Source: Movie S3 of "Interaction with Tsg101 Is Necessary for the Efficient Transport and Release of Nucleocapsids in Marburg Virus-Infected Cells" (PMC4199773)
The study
The authors ask what the host ESCRT-I protein Tsg101, which can bind a short PSAP motif in the Marburg virus nucleoprotein NP, does during virus assembly. They use Tsg101 knockdown, a recombinant virus with the motif mutated, electron microscopy and live-cell imaging.

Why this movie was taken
It is part of the live imaging of Tsg101 in infected cells. Human Huh-7 cells were infected with a recombinant Marburg virus that also encodes VP30-RFP (the PSAP motif is not mutated) and transfected with Venus1-Tsg101 and Venus2-Tsg101. Red: VP30-RFP, a nucleocapsid-associated viral protein. Green: Tsg101-Venus1/2, two Venus halves that fluoresce only when tagged Tsg101 molecules associate with each other. Yellow is red and green overlapping. Single merged panel, filming at 46 h after infection. Scale bar 10 µm. The printed clock runs from 0 to about 6 min 59 s; the caption instead gives 840.7 s at 2.475 s per frame, so the true interval is unsure.

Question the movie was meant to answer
How are the Tsg101 and nucleocapsid signals positioned relative to each other over time, and how does each behave?

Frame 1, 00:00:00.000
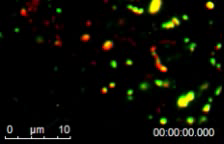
Late in infection, this Huh-7 cell is assembling Marburg virus. NP wraps the viral RNA, and with VP30, VP35, VP24 and L it forms rod-like nucleocapsids. Earlier work shows that these mature in inclusion bodies, then travel on actin to the plasma membrane, where VP40 drives budding, often at filopodia. Tsg101, part of ESCRT-I, normally sorts cargo at endosomes and recognises P(S/T)AP motifs such as the one in NP. The experiment asks where Tsg101 meets nucleocapsids and whether the two move together. VP30-RFP reports viral material; Venus reports only associated, overexpressed Tsg101, and split Venus rarely separates once joined.

At this moment the two pools overlap only partly. Large bodies, 2–3 µm across, hold both signals and are probably inclusions or clustered Tsg101 compartments, although saturation hides their internal arrangement. Many smaller puncta carry Tsg101 with little VP30, a few carry VP30 alone, and others carry both, often side by side. A VP30-rich string over 4 µm long bears patches of Tsg101. A single nucleocapsid is just under 1 µm, so this may be several in a row or one smeared by motion. One frame cannot show binding or shared transport; any delay between channels could also offset moving particles.

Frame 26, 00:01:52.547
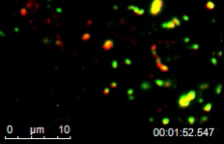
Most Tsg101-positive compartments hold their places while a few small ones move, so the bulk of both pools looks tethered or confined rather than in transport. The large mixed bodies and the side-by-side puncta keep their arrangement for nearly two minutes, apart from a slight common drift. The VP30-rich string also keeps its bends and Tsg101 patches, which makes motion smear unlikely. It is probably several nucleocapsids held along a filament, membrane or cell protrusion.

Among the movers, a small Tsg101 punctum beside the large paired body shifts about 1.5 µm, and a faint one with some VP30 near the weak VP30 cluster travels roughly 3 µm and returns. Such reversal suggests endosome-like movement on cytoskeleton, though no filaments are labelled. On the printed clock it averages about 50 nm/s, below the 100–500 nm/s reported for filovirus nucleocapsids (PMC6923871). However, new images come 5.6 s apart on that clock against 2.475 s in the caption, so the true speed may be about twice as high and cannot separate the two. Persistent proximity in the stationary structures fits association, but neither shared confinement nor this one weak mover establishes co-transport or PSAP binding.

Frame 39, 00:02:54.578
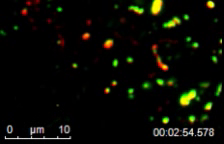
A small particle carrying both VP30 and Tsg101 has left the weak VP30 cluster on a sustained, directed run, the clearest sign so far that the two can travel together. It is probably the faint mover from the last note. It covers about 6 µm along a gently bending path without reversing, slowly at first and faster midway, and ends in the open region beside the larger VP30-rich bodies. Its average of roughly 100 nm/s on the printed clock sits near the low end of reported actin-driven nucleocapsid speeds; the caption's shorter interval would roughly double it, still within that range. Directed travel argues against free diffusion, but a nucleocapsid bearing Tsg101 and an endosome carrying viral material would look alike. Its brightening probably reflects a rise into focus. VP30 lies behind Tsg101 while the particle moves fast and closes up as it slows, as expected if both ride together and the two channels are recorded one after the other.

Elsewhere, a small Tsg101 punctum closes on the large paired body, while the string and most mixed structures stay put. Mobile joint particles are therefore a minority.

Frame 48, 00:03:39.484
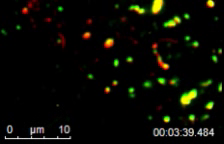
The travelling joint particle keeps going but loses most of its visible VP30, so the link between Tsg101 and nucleocapsid material looks less durable than its earlier run suggested. It covers about 3 µm more, roughly 65 nm/s on the printed clock, toward the stationary pair of mixed puncta without reversing. VP30 first trails behind Tsg101, then falls to about half while Tsg101 stays as bright, and a very faint VP30 spot remains along the path. A Tsg101 endosome may have parted from viral material, but a nucleocapsid tilting out of focus would look similar. Channel delay could explain the trailing offset, though not the later loss of VP30.

The small Tsg101 punctum reaches the large paired body and is no longer resolved from it, consistent with docking or fusion. Nearby, a Tsg101 compartment bulges and sheds a small punctum, which crosses the gap within seconds and abuts the end of the neighbouring elongated mixed structure. Tsg101 thus passes between neighbours as a discrete carrier, probably a vesicle, although contact need not mean that its contents mix. The string and the large bodies stay put, so Tsg101 exchange continues around a stable viral pool.

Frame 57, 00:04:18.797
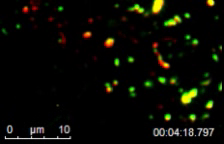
The Tsg101 carrier that lost most of its visible VP30 keeps travelling and stops against one of the two stationary mixed puncta. It covers about 3 µm without reversing, averaging roughly 75 nm/s on the printed clock, and ends side by side with the punctum's VP30-bearing part, still a separate Tsg101 spot. Its steady run with little detectable VP30 suggests that movement does not require much viral cargo, which favours an endosome-like carrier over a nucleocapsid bearing Tsg101. The meeting could be docking or chance overlap.

Other Tsg101 carriers also separate. The small punctum that had abutted the elongated mixed structure comes away again after about half a minute on the printed clock, so that was brief contact rather than lasting fusion. At the large paired body, a small Tsg101 punctum emerges on the side opposite to where one had docked about 50 s earlier, and then stays close. The same vesicle may have crossed over or under the body, or a new one may have budded; the merged signal hides which. The VP30-rich string and large bodies again hold position, so Tsg101 carriers turn over around a viral pool that stays anchored.

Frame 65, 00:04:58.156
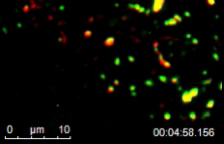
The Tsg101 carrier's contact with the mixed punctum proves temporary. It presses close enough for the two to merge optically, stays apposed for a few more seconds, then withdraws about 1.7 µm, roughly 50 nm/s on the printed clock. It leaves on the side where it had been sitting, with at most a trace of VP30 at its trailing side, while the mixed punctum keeps both signals. No visible bulk viral material was transferred, and complete, lasting fusion did not occur. A brief endosomal "kiss" or chance crossing of tracks would look alike, and transfer of a small amount remains possible.

Near the field edge another small Tsg101 punctum shifts about 1.7 µm, mostly in the second half of the interval, with a very faint VP30 signal beside it that is too weak to establish shared transport.

The Tsg101 puncta beside the large paired body and the elongated mixed structure stay separate. The VP30-rich string keeps its Tsg101 patches, again contrasting mobile Tsg101 carriers with persistent mixed structures.

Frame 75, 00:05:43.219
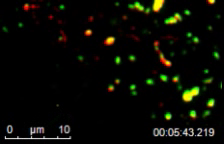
The Tsg101 carrier pulls free of the mixed punctum and starts a new directed run, and weak VP30 is visible with it again. It creeps for about 10 s, then moves steadily at roughly twice that speed, covering about 4.4 µm without reversing (near 100 nm/s on the printed clock). It now heads roughly back toward the region it came from. Two-way travel with stops fits an endosome whose opposing motors take turns, though actin-driven transport cannot be excluded.

Midway, a faint VP30 spot about half a micron away follows it, and a trace remains at the end. My earlier suggestion that it had shed its viral material is therefore less secure: it may have kept a little, dipping in and out of detection, or picked some up at the contact. The trailing offset could again come from channel delay.

The small Tsg101 punctum near the field edge drifts another 1.7 µm, with weak VP30 near it. The string and large mixed bodies remain anchored.

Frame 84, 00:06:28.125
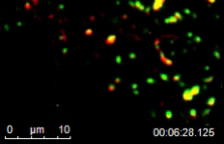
The Tsg101 carrier slows as it returns to within about 2 µm of a weak VP30 cluster, probably the one it left, so its travel looks more like shuttling than one-way delivery of a nucleocapsid to the surface. It covers about 2.7 µm without reversing, near 90 nm/s on the printed clock for the first 17 s, then at roughly half that speed. Slowing could reflect motor competition, crowding or a weak tether, as on endosomes. Weak VP30 stays at its edge and sits closer as it slows. That supports retained viral material and fits a channel delay behind the earlier trailing gap.

The Tsg101 punctum near the field edge runs about 3 µm toward a stationary Tsg101 compartment and stops just over 1 µm short, with little detectable VP30. Elsewhere, a VP30-rich extension beside a VP30 body shifts under 1 µm and becomes compact without obvious Tsg101, so viral material can also rearrange alone. The string and large bodies remain anchored.

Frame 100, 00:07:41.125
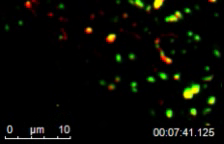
The Tsg101 carrier reverses again and heads back toward the pair of mixed puncta it touched earlier, so it is shuttling between two regions rather than delivering a nucleocapsid outward. It creeps at first, then sprints at about 150 nm/s on the printed clock for some 17 s and continues more slowly without turning back, covering about 7.5 µm and ending some 1.5 µm from the nearer punctum. The slowing I noted earlier preceded this reversal, which fits endosomal motors changing dominance better than a tether. Faint VP30 trails the carrier early in the run, now on the opposite side from before the reversal, as it would if it were carried. It then falls to the level seen at puncta holding Tsg101 alone, perhaps as the carrier leaves focus, so retention of viral material is uncertain for the rest of the run.

A small Tsg101 punctum beside the large paired body moves in by about 1.3 µm until the two are barely separable, another approach that could be docking or passage across the body. At the field edge, the other small punctum touches its Tsg101 compartment and comes away again. The VP30-rich string and large bodies stay anchored, so Tsg101 mobility again does not require bulk viral material to move.

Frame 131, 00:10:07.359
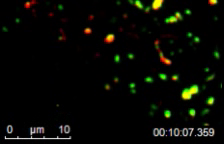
The Tsg101 carrier now goes past the mixed punctum, so it is travelling onward rather than simply shuttling between two regions, as I wrote last time. It merges optically with the punctum and emerges on the far side within about 45 s. It then covers about 4.4 µm at roughly 100 nm/s on the printed clock, slows almost to a halt, and resumes at about 70 nm/s. It ends about 1 µm from a faint, stationary Tsg101 punctum, having turned back at no point.

The go-slow-go pattern fits motor-driven endosomal transport, perhaps with a detachment or a track switch at the pause. After the second contact the carrier again shows no clear VP30, and the mixed punctum keeps both signals, though it looks more compact. Contact therefore moves no visible bulk viral material. A faint VP30 spot near the endpoint was already there, so it is not delivered cargo.

The VP30-rich string, with its Tsg101 patches, and the large mixed bodies remain anchored apart from slight common drift.

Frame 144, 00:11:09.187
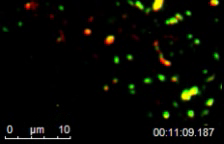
The Tsg101 carrier travels deeper into the Tsg101-rich region, again in a go-slow-go pattern, which strengthens the case for an endosome-like compartment on a motor-driven track. It leaves the faint stationary punctum at roughly 100 nm/s on the printed clock, slows sharply for about 20 s above a large mixed punctum, then resumes at roughly 50–100 nm/s. It covers about 4 µm and ends roughly 2 µm from the large paired body.

During the slowdown a weak VP30 spot lies within about half a micron. The carrier moves on while the spot stays behind, so the encounter produces no visible lasting capture. Crowding or a brief tether could explain the slowing.

A small Tsg101 punctum appears at the paired body's margin, opposite the side where one had moved in, and stays close. Passage across the body would look like this, and so would budding of a new vesicle. The VP30-rich string and large bodies remain anchored.

The clock has now passed 7 minutes, but each new image still advances it by 5.6 s, more than twice the caption's interval. True speeds may therefore be about double those read from the clock.

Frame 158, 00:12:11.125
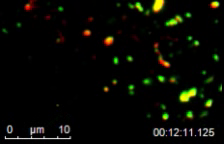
The Tsg101 carrier turns back before reaching the large paired body and returns to the mixed punctum where it stalled earlier, so its travel into this region was bidirectional, not simply onward as I wrote. It creeps for a few seconds, then runs about 1.6 µm at roughly 95 nm/s on the printed clock to lie beside the punctum. It next passes around or across the punctum, about 1.6 µm in 11 s, separates on another side, and nearly halts about 1.5 µm from it. Opposing motors plus a track switch at a crowded spot would produce this, although contact and re-budding of a different vesicle would look the same.

The carrier stops about 1 µm from a faint, lingering VP30 spot without clearly capturing it, and the mixed punctum keeps both signals, so again no bulk viral material visibly changes hands.

The small Tsg101 punctum at the paired body's margin withdraws by about 0.7 µm and then holds, so its contact with the body was brief. The VP30-rich string and large bodies remain anchored.

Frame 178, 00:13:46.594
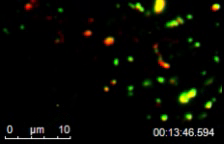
The Tsg101 carrier moves up to the faint VP30 spot and then lingers beside it, its longest stay yet next to that viral material. It covers about 1.4 µm in the first 17 s, roughly 85 nm/s on the printed clock, and the two signals partly overlap. They then separate by up to 0.9 µm, although a brief focus shift makes that distance uncertain. For the last minute the carrier only creeps around the spot, ending about 0.6 µm away. VP30 hardly moves, so the carrier comes to the viral material rather than hauling it. My earlier "without clearly capturing it" still holds, but a weak tether now seems more plausible; motor stalling in a crowded spot would look similar.

The small Tsg101 punctum beside the large paired body creeps away, then runs about 1 µm in the last 17 s to touch a neighbouring mixed body. Such partner switching fits reversible docking of endosome-like carriers. The VP30-rich string and large mixed bodies stay anchored.

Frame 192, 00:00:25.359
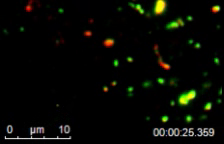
The Tsg101 carrier breaks away from the faint VP30 spot and runs toward the large paired body, so any tether between them was weak and temporary. After the clock restarts it first eases sideways at about 50 nm/s, then covers roughly 1.6 µm at about 190 nm/s and halts just under 1 µm from the body's margin. A burst after a long stall fits motors re-engaging with a track. On this clock the run looks unusually fast, but it covers only about 0.55 µm per image, no more than earlier runs. The VP30 spot stays behind and fades, perhaps by leaving focus, so visible bulk viral material is not hauled along, although a trace at the carrier's trailing edge cannot be excluded.

The small Tsg101 punctum that had just touched the neighbouring mixed body backs off by about 0.8 µm and holds, another reversible contact. The VP30-rich string and large bodies remain anchored.

The clock resets just after 14 min and its step drops from 5.6 to 2.8 s per image, yet every structure continues without a jump. Filming was probably continuous, with the earlier stamps running about twice too fast, so earlier speeds should probably be doubled.

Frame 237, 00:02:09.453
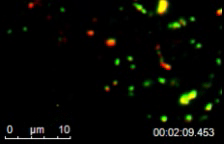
The Tsg101 carrier abandons the large paired body and makes its longest run so far, so that approach did not end in lasting docking. It shifts about 0.5 µm along the body in the first 14 s, leaves at roughly 130 nm/s, pauses for several seconds, then moves on at about 150 nm/s. It next turns between two stationary Tsg101 compartments, where only a faint, blurred signal marks it, and a sharp Tsg101 punctum reappears beyond them, about 1.2 µm from a small mixed punctum. The blurred signal can be followed through most of the turn, so these are probably one carrier, covering some 10 µm without a visible reversal at about 100 nm/s on average. Dipping out of focus would explain the dim stretch, although budding of a new vesicle from the mixed punctum remains possible.

VP30 is clear at the carrier's rear as it leaves the paired body and weaker at the trailing edge of the punctum that reappears. A trailing signal in the new direction fits retained viral material seen through a channel delay, though the amount is small. The VP30-rich string and large mixed bodies remain anchored apart from slight common drift, so long-range Tsg101 traffic again leaves the bulk viral pool in place.

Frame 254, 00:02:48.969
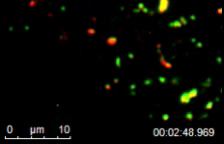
The Tsg101 carrier turns back before reaching the large VP30-rich bodies, loops, then runs to a stationary Tsg101 compartment and merges with it optically. It first retreats about 1.7 µm in 8.5 s (200 nm/s), slows to creep about 0.4 µm, then swings round at 150–200 nm/s. The compartment lengthens as it arrives, so it has docked or fused, although earlier contacts came apart and this one is only seconds old. Rapid reversal fits an endosome with opposing motors; the speed does not decide, because nucleocapsids are reported at 100–500 nm/s (PMC6923871). Weak VP30 follows behind the carrier and marks the compartment's arrival side, as retained cargo seen through a channel delay would.

Near the brightest body, a small Tsg101 punctum about 1.6 µm from the dim elongated mixed structure moves onto it within about 20 s. The two then look like one body with three Tsg101-rich lobes around a small VP30 signal. Docking of a separate carrier therefore explains the new shape; fusion is not shown. The VP30-rich string and large mixed bodies remain anchored.

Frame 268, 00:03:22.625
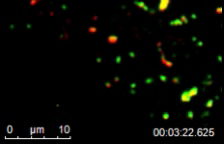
The Tsg101 carrier leaves the stationary compartment almost at once, so what I called docked or fused was another brief contact. Within about 6 s it bulges from the compartment's flank, and by 11 s it is a separate punctum while the compartment regains its shorter shape. It heads into the open region at about 110 nm/s, slows to roughly 65 nm/s and ends 3 µm away without reversing. Exit from a different side fits a switch of track, though fission of a new vesicle would look the same.

Weak VP30 lies at its trailing edge after separation and partly overlaps it as it slows to the end, while the compartment's VP30 edge has faded. That favours a little viral material travelling with Tsg101, with a channel delay producing the lag.

The Tsg101 punctum docked on the elongated mixed structure slides to its end, so the two briefly form a row, then lifts away until it is almost separate again. This contact too was transient, and the VP30-bearing centre keeps its place. The VP30-rich string and large bodies remain anchored.

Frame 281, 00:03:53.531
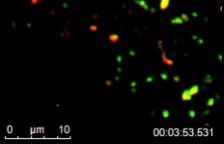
The Tsg101 carrier turns back toward the compartment it had just left but passes it without merging, so proximity alone does not lead to contact. It stays nearly still for about 8 s, moves about 1.1 µm in the next 8 s (130 nm/s) and pauses again. It then speeds up, covering about 1.6 µm in the last 6 s (near 280 nm/s), and ends between the compartment and the pair of mixed puncta. Per image this only matches its earlier sprints. Reversal, pause and acceleration again suggest an endosome with alternating motors and a choice of tracks.

Weak VP30 changes sides when the carrier turns and trails it again through the start of the final run, then is no longer clear at the end. Following a reversal is hard to explain by a fixed channel offset, so a little viral material probably travelled with it; at the end it either was left behind or fell below detection.

Near the large paired body, a Tsg101 punctum and the dim elongated mixed structure below it draw together within about 25 s, probably by contact or clustering. The VP30-rich string and large bodies remain anchored.

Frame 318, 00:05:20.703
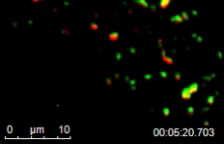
The Tsg101 carrier returns to the mixed puncta and then dithers between neighbours instead of starting another long run. It covers about 2 µm in the first 14 s (near 140 nm/s), skirting the nearer mixed punctum, and nearly halts between it and a two-lobed Tsg101 compartment. It then swings nearly 1 µm back to the punctum, merges with it optically and separates within about 17 s. It ends just under 1 µm from the two-lobed compartment, dim and without clear VP30. Competing motors or weak, crowded tethering would confine it this way; the punctum keeps both signals, so no bulk transfer is visible.

Near the large paired body, the small Tsg101 punctum pulls away from the elongated mixed structure and nears it repeatedly, so their earlier approach was reversible.

In the last image VP30 abruptly fringes the same side of many anchored structures, a jump of the sample between the two channels rather than redistribution. Such a shift affects every structure alike, so it does not explain VP30 that trails one moving carrier. The VP30-rich string and large bodies remain anchored.

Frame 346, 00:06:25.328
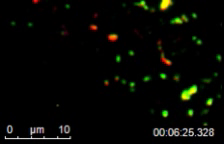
The Tsg101 carrier stays parked between its neighbours for the full minute, so the dithering I described has become a pause. It eases toward the nearer mixed punctum over about 20 s, then barely moves relative to the anchored structures. It ends about 1.1 µm from that punctum and 1.4 µm from the two-lobed Tsg101 compartment, without clear VP30 or lasting merger. Weak tethering, balanced motors or local crowding could hold it; the frames cannot separate these.

The small Tsg101 punctum near the large paired body draws back to nearly 2 µm from the elongated mixed structure, returns to within about 1 µm over the next half minute, then retreats again. Such repeated approaches fit confined or tethered movement rather than progress toward fusion.

The VP30 fringe shared by the anchored structures is gone by the next new image, about 3 s later, and their two signals overlap as before. It was a momentary jump between channels, not redistribution. The VP30-rich string and large mixed bodies remain anchored.

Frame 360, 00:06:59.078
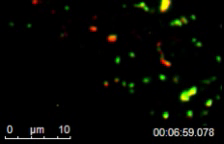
The Tsg101 carrier stays parked for another half minute, so its pause now exceeds a minute and a half. Relative to the anchored structures it shifts only about 0.2 µm toward the two-lobed Tsg101 compartment, ending nearly 1.2 µm away without clear VP30 or merger. Tethering, balanced motors or crowding still cannot be told apart.

Near the large paired body, the small Tsg101 punctum wavers about 1.5 µm from the elongated mixed structure, then closes to roughly 1.2 µm in the last few seconds until their edges almost touch. This is another approach without demonstrated fusion. A faint mixed punctum at the field edge nearly disappears, probably by leaving focus.

The VP30-rich string keeps its Tsg101 patches and the large mixed bodies hold position. As this recording ends, the system shows persistent Tsg101–VP30 association in anchored structures, alongside mobile, endosome-like Tsg101 carriers. The best-followed carrier started with clear VP30 and later carried little, which nevertheless trailed it on many runs; that favours limited, intermittent co-transport. Proximity alone cannot show that PSAP binding holds the anchored pools together.

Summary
Marburg nucleocapsids, reported by VP30, must reach budding sites; Tsg101 normally sorts endosomal cargo and can bind NP's PSAP motif. Two pools behave differently here. The clock runs to about 14 min, restarts with half the step per image, and ends at 6:59, but the structures and drift continue smoothly. About 300 distinct images at 2.8 s give the caption's 840.7 s, so this is probably one 14-min recording in which speeds before the restart are really about twice those printed. Large mixed bodies, side-by-side puncta and a VP30-rich string with Tsg101 patches stay anchored throughout. A minority of small Tsg101 puncta move. One, if tracked correctly, leaves a weak VP30 cluster by 2:54 with clear VP30, loses most of it by 3:39, touches a mixed punctum and withdraws by 4:58, then stops and reverses repeatedly. After the restart it contacts a Tsg101 compartment (2:48), leaves by 3:22 and parks near the mixed puncta from about 5:20 to 6:59. Its reversals suggest an endosome-like carrier. Speed does not help: at 2.8 s per image its runs reach 100–300 nm/s, within the published nucleocapsid range (PMC6923871).

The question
Partly answered. Positioning is clear: Tsg101 and VP30 overlap or abut persistently in anchored bodies, puncta and the string (before the restart 0:00, 4:58 and 11:09; after it 2:48 and 6:59), while many Tsg101 puncta show little VP30. Behaviour is also clear for the main pools: mixed structures mostly stay put, and small Tsg101 carriers move among them. Limited co-transport is likely. On the run ending at 2:54 the carrier holds clear VP30. Afterwards a weaker VP30 signal usually lies behind it and changes sides when it reverses, as expected if it is carried and the channels are recorded in turn. On parts of its path (about 7:00–7:41 and 9:10–10:07) VP30 is no stronger than in Tsg101-only puncta, so continuous carriage is not shown. The movie cannot show PSAP dependence, because it has no mutant comparison, and split Venus reports only associated, overexpressed Tsg101.

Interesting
1. The VP30-rich string keeps its bends and separate Tsg101 patches for the whole movie. Tsg101 may sit at particular sites along nucleocapsids held on a filament or protrusion. The persistence is certain, the identity a guess. Correlative electron microscopy with actin and membrane labels would test it, and the PSAP mutant would show whether the patches need the motif.

2. The Tsg101 carrier repeatedly meets mixed structures and separates without visible bulk transfer (4:58; after restart, 5:20), while a little VP30 seems to follow it. This could be an endosome holding viral material, kiss-and-run exchange, or crossing tracks. I am fairly confident of contact and separation, less so of one carrier's identity throughout. Rab5/Rab7 markers, simultaneous two-channel 3D imaging and nocodazole would help: nucleocapsid runs are reported to need actin but not microtubules (PMC6923871).

3. Small Tsg101 puncta dock on the elongated mixed structure and leave again. One shed by a neighbouring compartment abuts it at 3:39 and is gone by 4:18; later a punctum moves onto it, giving three lobes around VP30 (restart, 2:48), and is nearly off again by 3:22. Contact and release are clear; whether contents mix is not. Super-resolution imaging with a membrane dye, and photobleaching one lobe to test continuity, would distinguish these.

